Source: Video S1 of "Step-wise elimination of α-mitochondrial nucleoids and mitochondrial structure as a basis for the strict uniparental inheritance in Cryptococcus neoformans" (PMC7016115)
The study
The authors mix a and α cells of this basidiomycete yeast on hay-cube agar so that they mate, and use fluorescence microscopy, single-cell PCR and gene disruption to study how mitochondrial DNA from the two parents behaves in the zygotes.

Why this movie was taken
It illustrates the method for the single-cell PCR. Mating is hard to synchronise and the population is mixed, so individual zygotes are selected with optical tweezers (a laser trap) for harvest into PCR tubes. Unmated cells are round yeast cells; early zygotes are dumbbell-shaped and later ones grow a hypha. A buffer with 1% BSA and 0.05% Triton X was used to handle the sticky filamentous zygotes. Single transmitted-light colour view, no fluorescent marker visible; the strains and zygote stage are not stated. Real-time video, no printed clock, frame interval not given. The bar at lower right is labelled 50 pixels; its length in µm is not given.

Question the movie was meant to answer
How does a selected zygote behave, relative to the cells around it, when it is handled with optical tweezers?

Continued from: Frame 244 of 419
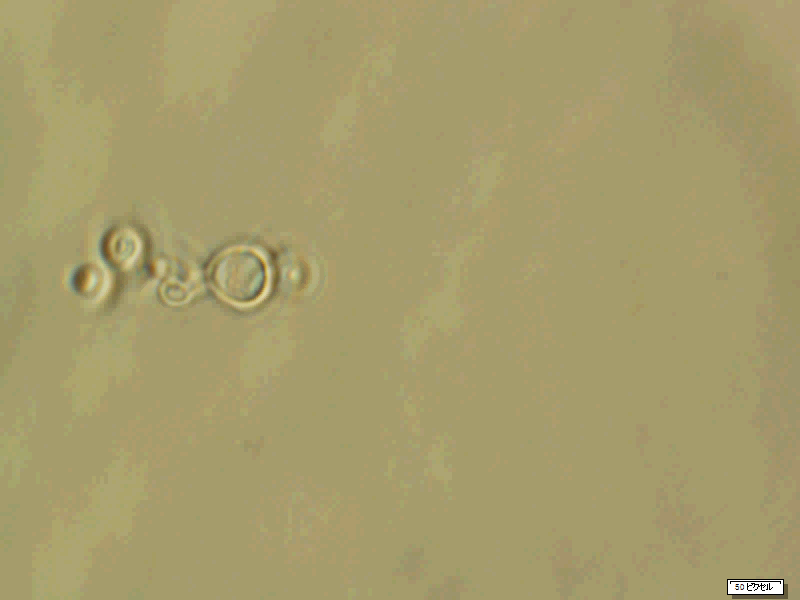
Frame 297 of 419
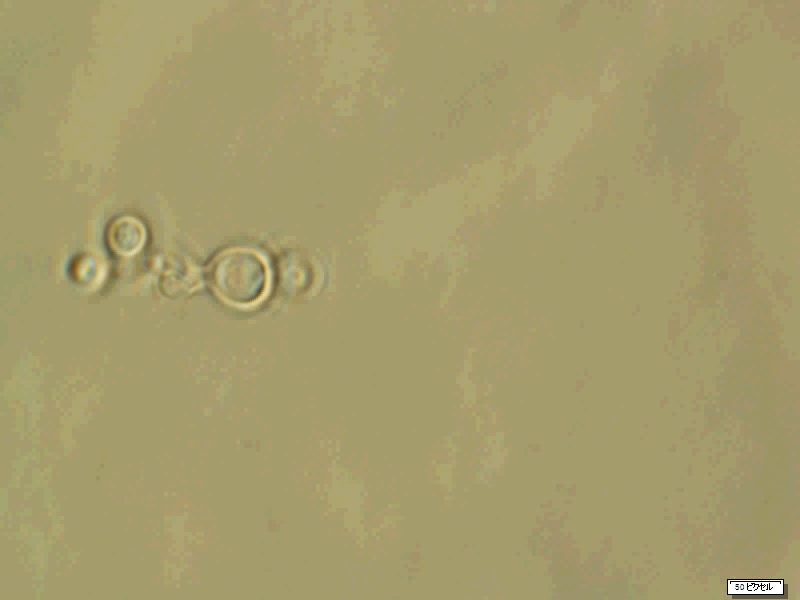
The trap now holds the zygote steadily, with its tail settled, while the tow continues. A broad, defocused band of shading sweeps past early on, travelling from the small cell's side toward the tail, as an out-of-focus chamber surface would if the stage were still moving. The tail points within a few degrees of that direction, so steady drag is probably what keeps it straight. No unmated cell comes into view.

The large cell stays fixed while the end bodies turn only a few degrees, mostly early. One end body gains a sharp, complete rim around granular contents and the oval in the stalk fades, so the body has probably rolled, tilted or shifted slightly in depth. The end body therefore looks like a round yeast cell or bud rather than a hyphal tip. The large cell's wall runs smoothly into a tapering neck, favouring true continuity there, but the junction with the end bodies is unresolved. Nothing suggests growth.

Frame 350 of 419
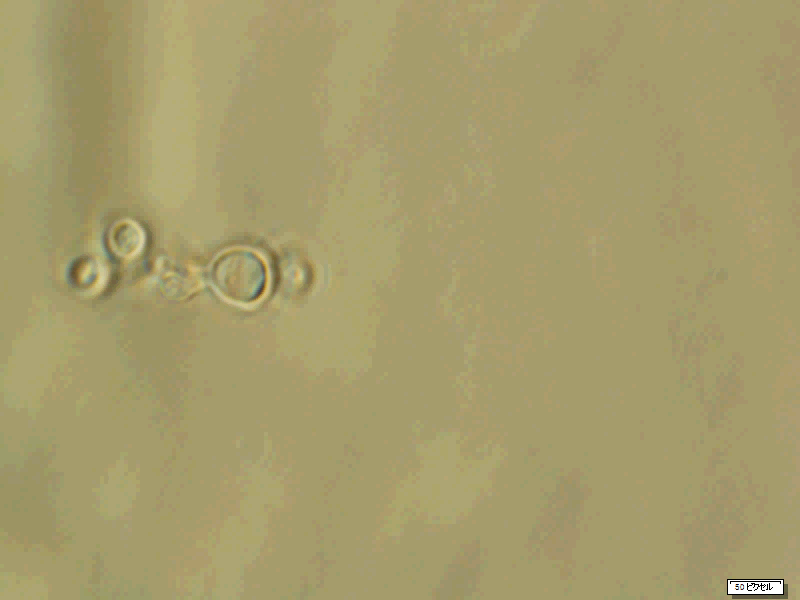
The trapped zygote stays steady while the tow continues, because its tail already lies along the flow and drag has little leverage left to turn it. Defocused shading, probably a chamber surface, again passes from the small cell's side toward the tail, at a nearly even pace throughout and over about six zygote lengths in all. Even then the large cell stays in place and the end bodies turn by only a degree or two. The trap therefore holds against this drag, and the attachments along the chain bear it without visible stretching. No unmated cell comes into view, so the zygote remains isolated for harvest.

The oval in the stalk comes and goes without a trend, probably because of slight rocking or focus. The neck still narrows from the large cell and widens into this oval, which fits either a budded cell or a constricted hyphal segment. Nothing suggests growth.

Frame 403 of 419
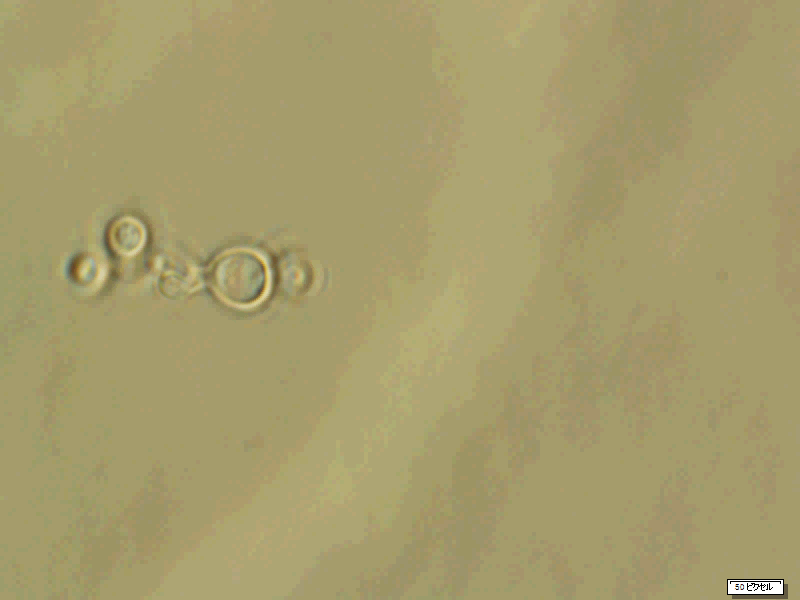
The zygote is in mechanical balance in the trap: the grip on its large cell steadily offsets the drag of the tow, and the chain of cells stays aligned behind it. The tow probably runs on at a nearly even pace, because the defocused shading, likely a chamber surface, passes from the small cell toward the tail over more than six zygote lengths in total. Through this the large cell, neck and end bodies keep their places and spacing, so the connections withstand a long, sustained load without visible stretching or shedding. No unmated cell appears, which keeps the zygote suitable for single-cell PCR.

The large cell's wall still narrows into the neck, and the oval beyond it carries a small bead toward the end bodies. The bead persists, so it is probably a real structure: a small bud, part of a bent hypha or perhaps a clamp-like outgrowth. Faint shading beneath the rimmed end body may be an out-of-plane link. Neither settles hypha versus bud chain, and no growth is evident.

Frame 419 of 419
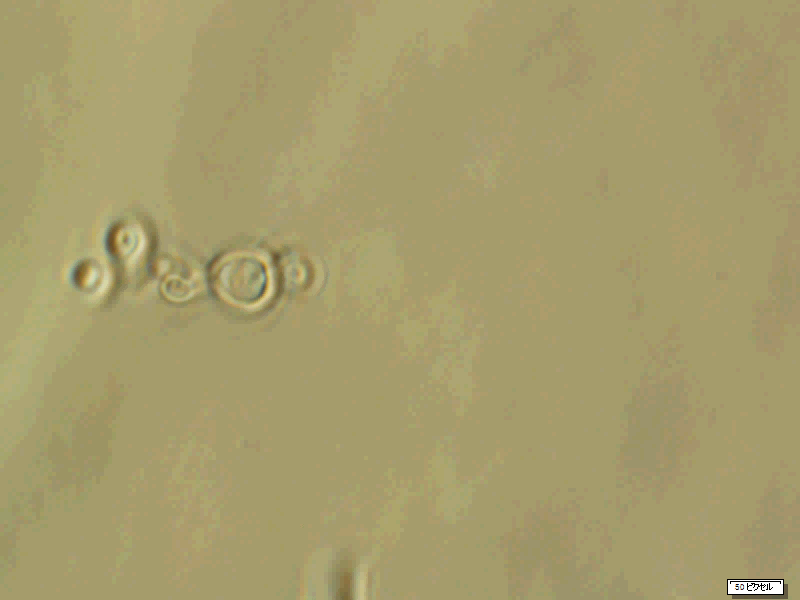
The zygote stays in the trap as the tow stops, and releasing the drag lets its body edge back upstream and probably settle slightly in depth. The chamber shading moves tailward until just before the end, then slows sharply and halts, and a dark defocused object that entered with it stops too. That object is probably debris or a surface feature, but a yeast cannot be excluded.

Once the pull is gone, the large and small cells shift upstream by about 4 percent of the large cell's diameter, as a body relaxing in a trap would. At the same time the stalk's oval gains a complete rim while the large cell, its neck and the rimmed end body all soften. Because these parts lie at different depths, a small shift of the whole body along the beam, a tilt, or refocusing could each do this. No part swings far or detaches, so the zygote keeps its heading without flow.

The end body now looks teardrop-shaped, narrowing toward the stalk, which strengthens the suspected out-of-plane link. This suits a bud on a neck, though an out-of-focus hyphal segment could look similar. Hypha versus bud chain, zygote stage and mitochondrial genotype remain unknown; the movie shows selective, intact transport, but not the harvest itself.

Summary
*Cryptococcus* a and α cells mate by fusing, so a zygote begins with both parents' cytoplasm and mitochondria. Reading its mitochondrial genotype requires separating it from unmated neighbours. No frame interval is given, so times are frame numbers; about one frame in fourteen is missing, which makes apparent jumps in speed there unreal.

At frame 1 the presumed zygote, a small cell, a large cell and bodies beyond, lies among separate round cells. A focus sweep (frames 8–31) shows that the bodies form a chain of elongated segments ending in round cells. Near frame 49 the whole group jerks as one body, and by frame 75 it is held while the neighbours sweep past. The neighbours and the chamber's shading move together, so the stage is probably moving at a nearly steady pace with changing headings. From frames 75 to 225 drag repeatedly turns the tail behind the flow (frames 120, 133, 191, 213), with a lag and with reversals when the flow turns. The small cell overlaps the large one, then reappears, which indicates stacking and untilting rather than new fusion. The grip probably centres on the large cell.

The last neighbour leaves near frame 204. The intact chain then holds steady under continuing tow, which stops just before frame 419. No growth is evident; these changes are passive mechanics.

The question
The movie answers this clearly for mechanical behaviour. The selected zygote stays nearly fixed in view while surrounding cells are carried off (frames 67–204). It pivots as a connected, slightly flexible body, keeps its attached bodies, and captures no neighbour, even when one passes within a cell diameter (frames 127–133). By frame 244 it is alone, and it remains intact at frame 419, although an unidentified dark object appears in the distance.

It answers only partly as a demonstration of the method. The beam is invisible, so trapping is inferred; zygote identity rests on shape; and harvest, viability and PCR are not shown. Without a comparison buffer, the role of BSA and Triton cannot be judged.

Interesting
First, the far end carries two rounded bodies (frames 20, 133, 244, 419), reached through elongated segments with constricted joints (frames 12–30). They look more like yeast cells or buds than a hyphal tip, so the zygote may be budding from a short hypha, the chain may be pseudohyphal (cells separated by constrictions rather than septa [PMC9815591]), or unfused cells may adhere firmly. Confidence is moderate for roundness, low for origin. Wall and nuclear stains, then separate PCR of each body, would test this; adhering cells could confuse a single-zygote genotype.

Second, the large cell has the small cell joined by a narrow neck on one side and the stalk on the other (frames 12, 36, 244). In the usual model the α cell sends the conjugation tube and the hypha grows from the a cell's side of the dumbbell, although which parent makes the tube is disputed [PMC7559238]. The large cell might therefore be the a parent, the small cell's neck the tube and the stalk a young hypha. This is a low-confidence guess; a bud on either side fits too. Parent-specific fluorescent labels and three-dimensional imaging would decide.

Third, the tail swings while the small cell hardly follows (frames 213–244), suggesting a flexible stalk. Confidence is low to moderate, since rolling could look similar. Calibrated flow with focal stacks and wall staining could map stiffness.

